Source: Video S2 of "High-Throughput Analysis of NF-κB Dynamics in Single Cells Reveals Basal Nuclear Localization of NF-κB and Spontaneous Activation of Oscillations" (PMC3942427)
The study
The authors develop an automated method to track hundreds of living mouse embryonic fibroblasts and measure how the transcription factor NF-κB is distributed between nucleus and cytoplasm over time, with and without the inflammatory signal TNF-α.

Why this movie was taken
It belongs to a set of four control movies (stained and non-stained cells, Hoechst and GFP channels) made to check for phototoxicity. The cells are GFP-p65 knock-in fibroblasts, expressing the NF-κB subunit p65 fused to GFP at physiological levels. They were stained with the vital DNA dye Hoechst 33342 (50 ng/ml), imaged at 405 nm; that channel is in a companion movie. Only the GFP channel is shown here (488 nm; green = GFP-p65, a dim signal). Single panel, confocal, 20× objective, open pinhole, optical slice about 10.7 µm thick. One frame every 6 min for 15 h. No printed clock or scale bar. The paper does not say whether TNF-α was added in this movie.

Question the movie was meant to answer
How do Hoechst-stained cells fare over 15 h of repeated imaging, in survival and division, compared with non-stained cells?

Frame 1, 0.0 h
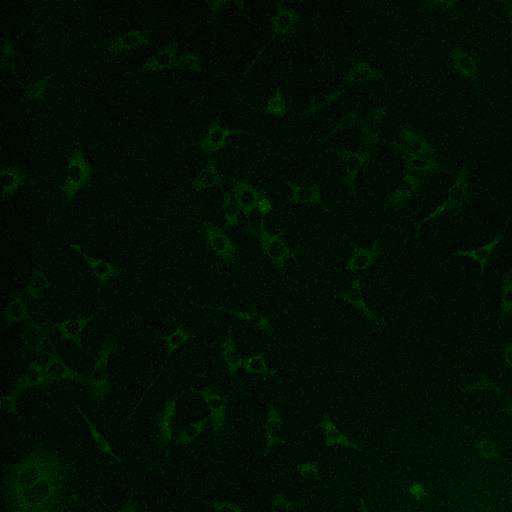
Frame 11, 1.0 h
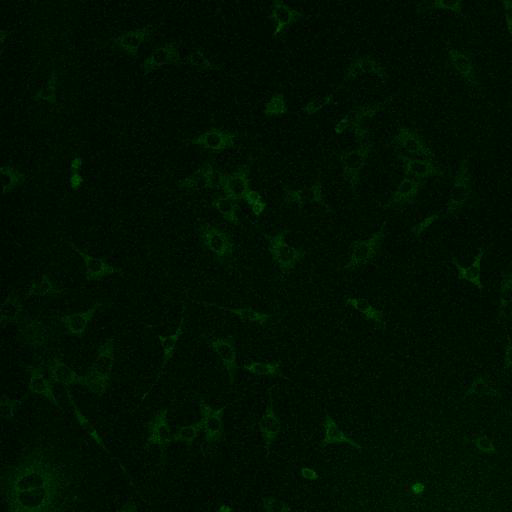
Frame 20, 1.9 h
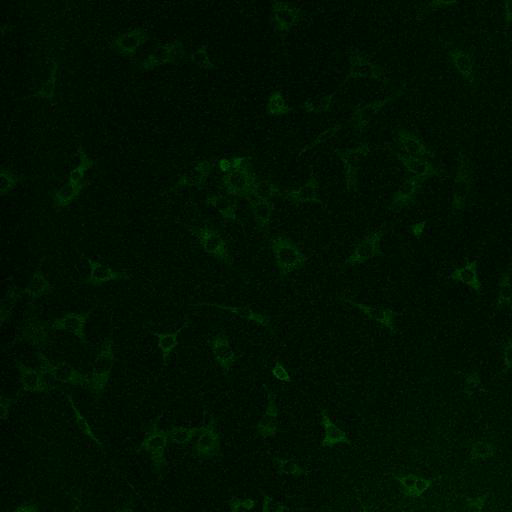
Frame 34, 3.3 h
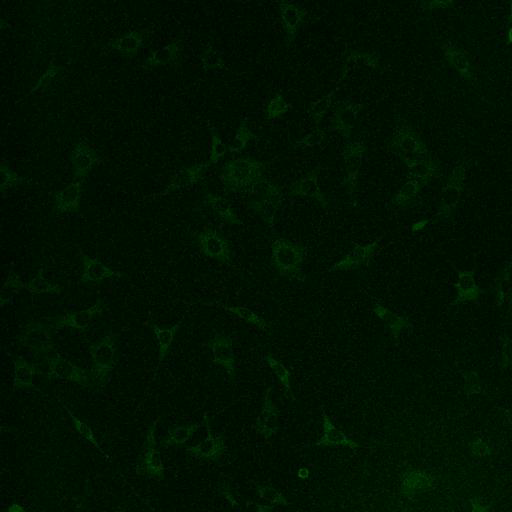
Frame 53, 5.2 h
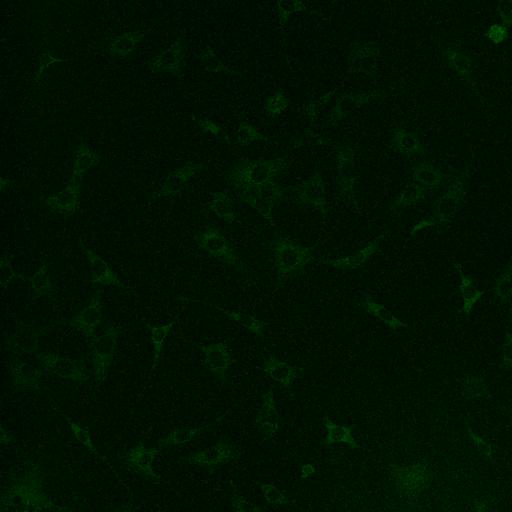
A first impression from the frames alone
Mitotic entry nearly stops after the first two hours, although cells already close to mitosis get through. Seen: five mitoses or attempted mitoses in the first two hours, then one (rounding at 8.4 h, cleaving at 8.7 h) in the next thirteen, while most cells stay attached, motile and p65-poor in the nucleus. My earlier comparison counted at least ten divisions in the non-stained movie from fewer starting cells, nine of them after two hours. Established: DNA damage can hold cells in G2, while cells past the commitment point still divide. Inference: Hoechst plus illumination acts as a checkpoint stress that does not kill, so a survival-only phototoxicity test would miss it. The lull begins within about 2 h, too soon for a G1 or S block alone, so it points to late G2. Small counts by eye and density differences leave chance open.

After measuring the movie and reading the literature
Dyed cells almost stop dividing during filming
In one field of about 60 mouse cells stained with a common DNA dye, five nuclear divisions were completed in the first two hours of filming and only one in the next thirteen, while an undyed field of about 39 cells had one and then twelve; the dye, alone or with the light, is a likely but untested cause.

The causal tests this claim needs cannot be run on these files: there are no replicate fields, no dye-without-light control, no damage marker and no measure of cell-cycle position. What can be established is a division count in one stained and one non-stained field.

Fibroblasts stained with Hoechst to film NF-kB mostly survive 15 h, but in this field they almost cease to divide. Video S1 shows the same cells' chromatin, so each division could be checked. Five nuclei divide in the first two hours and one in the following thirteen. Two of the five were already round at frame 1, and one lies at the edge. One other rounding keeps a single nucleus and was rejected.

From about 39 cells, the non-stained field produces 13 divisions, 12 of them after two hours. After two hours that is about 12 in 610 cell-hours against 1 in 780, p about 1e-4 to 1e-3 under a shared rate. The window was chosen after looking. Over the whole movie it is 13 against 6, roughly p 0.03 by hand estimate.

Stained nuclei grow: 42 of 43 tracked ones enlarge by more than a fifth, median 1.55-fold, with integrated Hoechst up 1.44-fold; a half-maximum outline agrees. This fits growth without division but does not show replication or late G2. There are no 2N and 4N groups, the Hoechst rise is unrelated to starting value, and dye may still be entering. A poor GFP-based measure of nuclear size also rose in non-stained cells, so the growth may not be caused by dye.

A second stained field, S5, has TNF added. It shows no divisions in the first two hours and two later, at 5.6 and 6.1 h. The low rate is seen again, though confounded by TNF; the early burst and stop are not.

The paper reports equal death rates and no change in mitosis duration or segregation, with no division count. Equal survival is compatible with this finding. Segregation is less clean than stated in two stained divisions, but a three-way division in non-stained cells warns against blaming the dye. Serum had been cut to 0.1%, presumably for both dishes.

Hoechst 33342 at 57 nM inhibits proliferation, below the roughly 80-90 nM used here; SiR-Hoechst lowers mitotic entry; near-UV light delays mitosis. The lull is therefore real in this field and probably, not certainly, a case of a known dye effect. The checkpoint mechanism and the two-hour onset remain inference.

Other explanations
1. Chance or field-to-field difference: about 18%. p 1e-4 to 1e-3 after 2 h, but 1 field each, a window chosen after looking, possibly correlated divisions, and only about p 0.03 over the whole movie.
2. Serum withdrawal (0.1% FCS, 6 h before imaging) or density (about 60 against 39 cells): about 17%. A lull fits cells leaving the cycle. Against: S4 presumably had the same medium and divided 12 times after 2 h. Not testable here.
3. Dye without light against dye with light: not separable; both are inside the main explanation.
4. TNF added at frame 2: about 3%. Not stated for this movie; no synchronous nuclear p65 wave of the kind seen in S5.
5. Missed mitoses or display artefact: about 2%. Chromatin was checked in S1, and GFP reading finds 13 divisions in S4.

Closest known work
Nearest, opened: PMC11468280. Same dye: 57 nM Hoechst 33342 significantly inhibits proliferation, 7-28 nM does not; cites G2/M arrest at 5 uM and notes phototoxicity may show as altered proliferation. Differs: other cells, days-long counts, no timing of mitotic entry.
PMC5962532, opened: SiR-Hoechst lowers mitotic entry by over 40% in RPE1 and U2OS, with gamma-H2AX and G2 arrest, mitosis duration unchanged; warns that normal mitosis does not prove absence of effect. Differs: dye, light, cells, modelled S-phase origin.
PMC6123973, opened: adds Hoechst only at the end because dye and UV cause damage responses and arrest.
PMC12738901, opened: near-UV light alone delays mitosis and reduces dividing cells.
PMC10509460: abstract only, SiR-DNA with light gives segregation errors.
Purschke 2010 on Hoechst 33342 phototoxicity in time-lapse: seen only as a citation, not opened, and possibly closest.
LEFT AS NEW: the division timing in this published control pair, with one field per condition.

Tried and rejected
Automatic rounding counts in GFP: false hits from bright spread cells, and more hits in S4 (53) than S2 (22); used only to list candidates. Saturated-chromatin detector: found nothing although mitoses are visible, so uninformative. GFP-hole nuclear size: correlation with Hoechst area 0.58-0.78 early, near zero after f120; the non-stained value rose too, so growth has no valid control and may not be dye-specific. DNA-content peaks: none resolved among 43 nuclei, and no relation between starting Hoechst and its rise. S3 as a nuclear movie: no signal. First-stage count of five mitoses or attempts kept as five nuclear divisions, but the list changes: one rounding rejected and one edge division added; two were already round at frame 1.

